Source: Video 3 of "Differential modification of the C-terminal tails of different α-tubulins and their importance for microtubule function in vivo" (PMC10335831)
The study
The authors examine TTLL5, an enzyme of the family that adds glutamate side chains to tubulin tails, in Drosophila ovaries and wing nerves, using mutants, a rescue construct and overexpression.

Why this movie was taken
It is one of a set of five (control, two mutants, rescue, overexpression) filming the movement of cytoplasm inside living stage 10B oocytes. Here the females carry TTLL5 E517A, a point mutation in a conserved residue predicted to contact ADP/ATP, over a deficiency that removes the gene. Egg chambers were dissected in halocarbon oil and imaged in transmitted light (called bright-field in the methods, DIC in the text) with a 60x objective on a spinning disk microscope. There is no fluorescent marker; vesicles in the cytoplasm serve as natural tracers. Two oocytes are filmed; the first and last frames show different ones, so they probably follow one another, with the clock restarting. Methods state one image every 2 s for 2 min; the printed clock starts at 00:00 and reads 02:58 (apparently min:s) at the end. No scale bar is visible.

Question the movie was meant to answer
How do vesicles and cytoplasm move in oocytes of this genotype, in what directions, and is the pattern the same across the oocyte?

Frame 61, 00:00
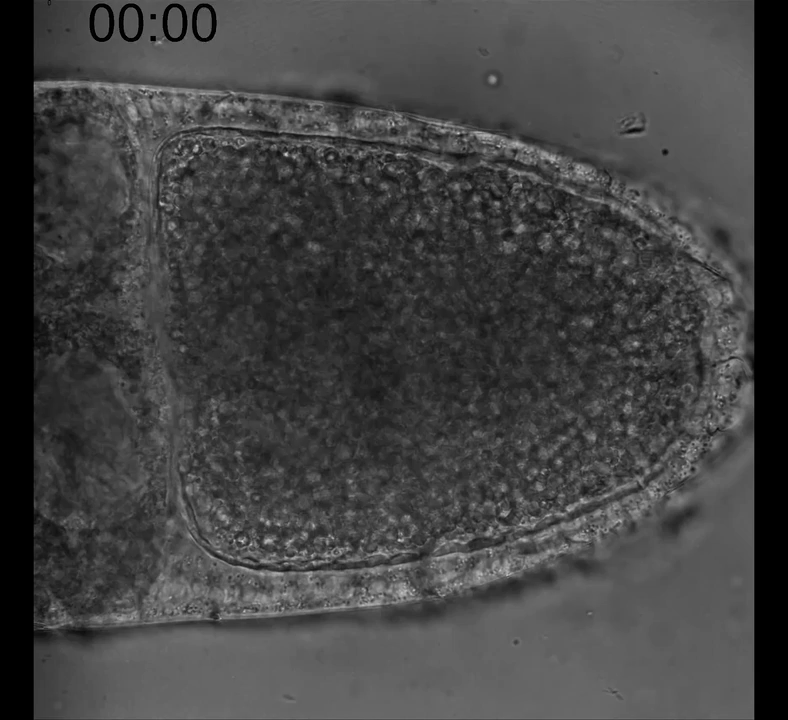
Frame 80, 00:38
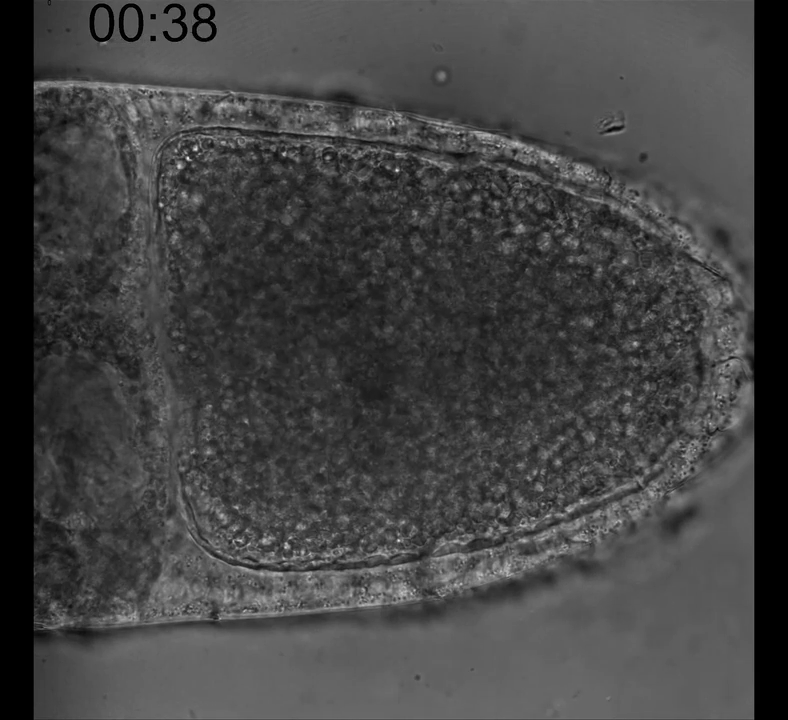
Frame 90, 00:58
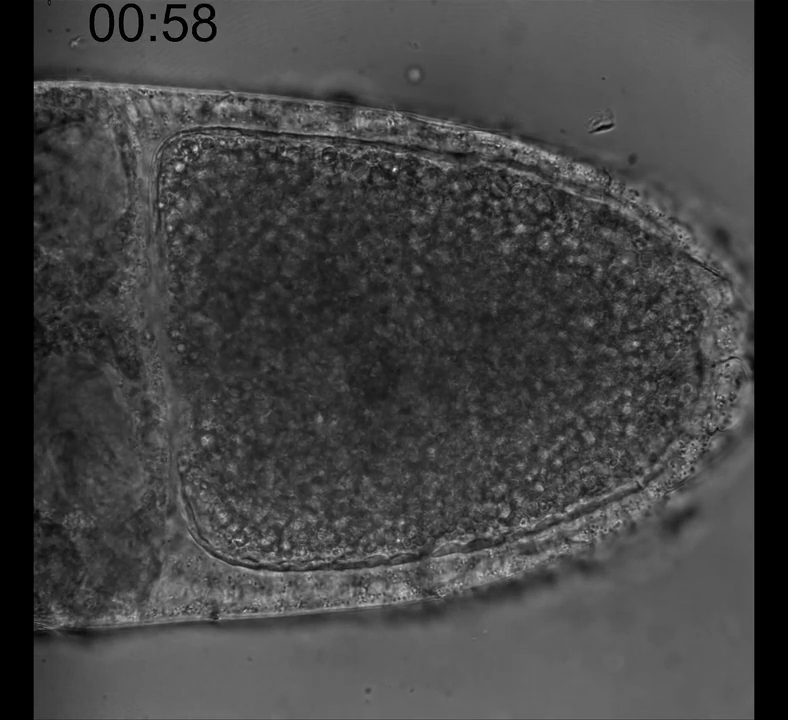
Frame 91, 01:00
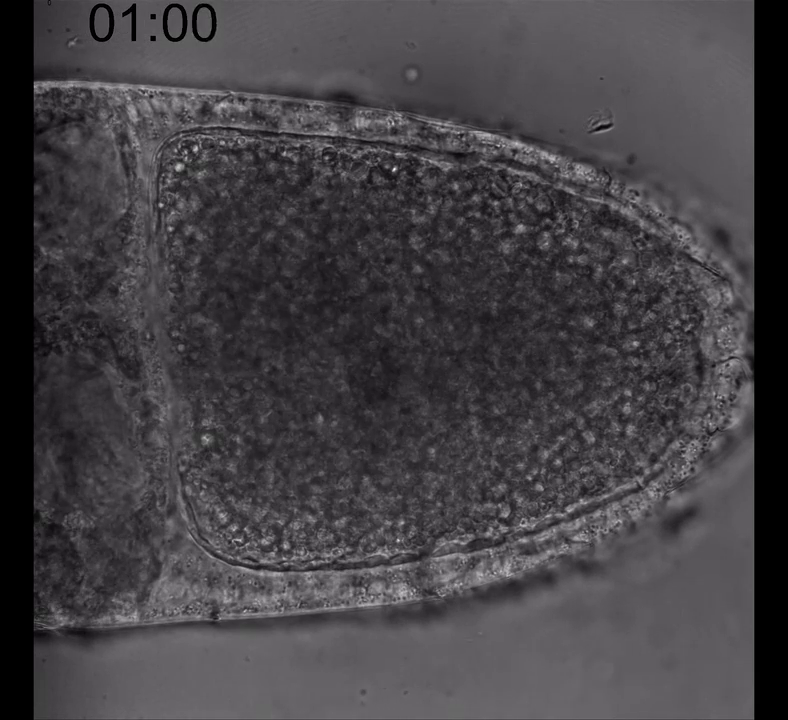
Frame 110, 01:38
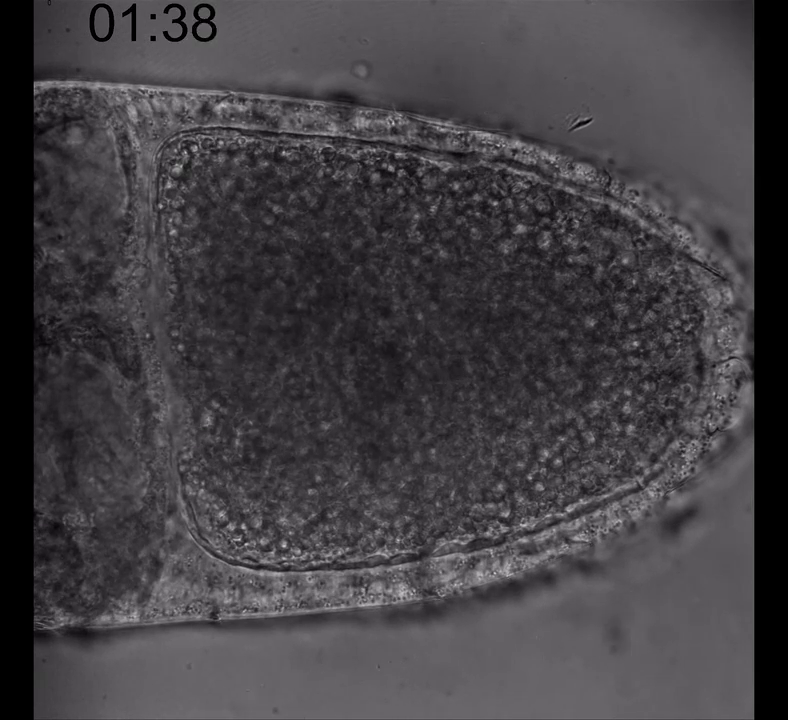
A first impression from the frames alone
The eddies are about as long as they are wide, so a local anterior drive might confine them without a stiff posterior. Each of the second oocyte's two eddies spans about half the cell width and a similar length. The first oocyte's single loop spans most of the width and roughly half the length. From established low-Reynolds-number physics, flow driven at one end of a closed container dies away over about the width of the eddy. An active anterior region in ordinary cytoplasm could therefore leave the posterior almost still. This is an alternative to the notes' explanations of weak force everywhere or stiff posterior cytoplasm. It would mean the mutant lacks drive along the posterior-lateral cortex, perhaps because microtubules there are sparse or inactive, as in the earlier anterior-rich microtubule layout. The eddy proportions come from the frames and notes; the mechanism is inference.

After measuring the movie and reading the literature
Still egg rear: viscous damping explains one of two
In two of two fly eggs with a defective tubulin-modifying enzyme, cytoplasm swirls only in the front half; in one of them ordinary viscous damping roughly accounts for the still rear, while in the other the flow stops two to three times faster than simple fluid predicts.

What could not be shown comes first. The passive-fluid explanation worked in one of two mutant oocytes; the anterior-only drive fit and a yield-stress fit were not run; microtubules, motors and stiffness were not measured.

What is seen: in 2 of 2 E517A oocytes the streaming cytoplasm is confined to the front. In the second, vesicles run forward along both sides, inward along the anterior face and rearward in a central jet, making two mirror-image whorls. Speed falls from 0.45 px/frame in front to 0.04 just beyond mid-length and 0.01 further back. The first has one slower loop, also stopping near mid-length. None of 8 oocytes in the control, null, rescue and overexpression movies has so still a rear (posterior/anterior ratio 0.51-2.88 against 0.07-0.13).

The reader proposed that viscous damping behind an anterior drive suffices. I imposed the measured velocities at one section and solved passive viscous flow behind it. In the second oocyte, from x=300, the prediction stays within about 40% as speed falls seventeen-fold to x=525. In three control or rescued oocytes the same test falls 2-11-fold or more short in the rear, so it can detect posterior drive, although flux balance there is imperfect. A rigid rear wall fits worse in 2 of 2, with the caveat that a wall cannot give the slow tail. A stiff rear is therefore not required in the second oocyte.

Against it: that oocyte's edge is sharper than viscous, 3.8-fold against 1.7-fold over 36 px, and the prediction from x=380 is twice too high behind the edge. The edge softens to 2.6-fold with background subtraction; synthetic movies give about 1.8-fold. The first oocyte's loop is shorter than wide and its flow falls two to three times below prediction. Off-plane flow or a yielding posterior could explain this; two oocytes cannot decide.

The null mutant does not show the pattern (0 of 2), and its first oocyte moves mainly behind mid-length. So no claim is made for loss of TTLL5 in general, only for these two E517A oocytes. Sparse or inactive posterior microtubules remain inference; reduced posterior kinesin is reported for other alleles.

The pattern is in the source paper: Figure 6D draws two anterior whorls for E517A, and the text mentions posterior disruption. The physics is known from stage 9 wild type, where Stokes flow from an anterior-rich microtubule array is strong in front and weak behind. What remains new is a small quantitative test and an unexplained sharp boundary.

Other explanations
1. Anterior drive plus stiffer, yielding or granule-packed posterior. For: edge steeper than viscous in both oocytes, fixed for 3 min in oocyte 2; posterior granules barely move. Against: not needed for the overall fall in oocyte 2; background subtraction softens the edge. No yield model was fitted. About 30%; the better reading of oocyte 1.
2. Fully rigid posterior. A no-slip wall at any of the positions tried (x=400-520) fits worse than open fluid in 2 of 2 oocytes. Caveats: planar only, a wall cannot reproduce the slow tail, and a wall at 520 is nearly as good as none in oocyte 2 (0.202 against 0.174). About 5%.
3. Weak drive everywhere. It should keep the posterior/anterior ratio; it falls from 1.35-1.42 (2 of 2 controls) to 0.07-0.13 (2 of 2 E517A). About 5%.
4. Imaging artefact (focus, static overlay, compression). Overlay lowers all speeds and makes no edge. About 5%.
5. Off-plane geometry differing from my extruded model. It could account for the misfit of oocyte 1; untested. About 5% as a full account.
A stage-9-like slow flow persisting at 10B is compatible with the best explanation, not a separate rival.

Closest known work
Nearest: PMC4580948 (opened; Khuc Trong 2015). Stokes flow driven by an anterior-rich microtubule array in stage 9 wild type is strongest in the anterior half and rarely reaches the posterior pole, matching PIV; computed flow slightly over-reaches, as in oocyte 1 here. Same physics. Differs: stage 9, wild type, forces in the bulk.
PMC5688094 (opened): stage 9 vesicle flow 45 nm/s anterior, 28 posterior, linked to the microtubule gradient; milder contrast.
PMC10335831 (source, opened): reports and draws the pattern.
PMC13622435 (opened in part): microtubule beds in Stokes fluid at 10B, cell-spanning flow.
PMC7616086, PMC2034408 (abstract only): swirling instability; persistent actin mesh blocks late streaming, relevant to rival 1.
Left as new: only the quantitative passive-flow test in two E517A oocytes and the sharper-than-viscous edge.

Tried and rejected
First PIV plot unreadable, redrawn with normalised arrows. Duplicate frames in videos 1, 2 and 5 removed. Axisymmetric model rejected at x=300-340: relative flux about -0.6 against -0.01 to -0.05 planar; planar balance itself worsens to 0.16-0.45 at x=380-430. PIV locking as cause of the edge: synthetic movies show none. Rigid rear wall rejected within its caveats. Long-lag anterior speeds are biased low because eddies turn and shear; not used. A PMC id taken for Lu 2018 opened an unrelated paper. No micrometre speeds: the movie has no scale. Not run: anterior-only boundary-drive fit, yield-stress fit, passive test in null, overexpression and the second control oocyte.

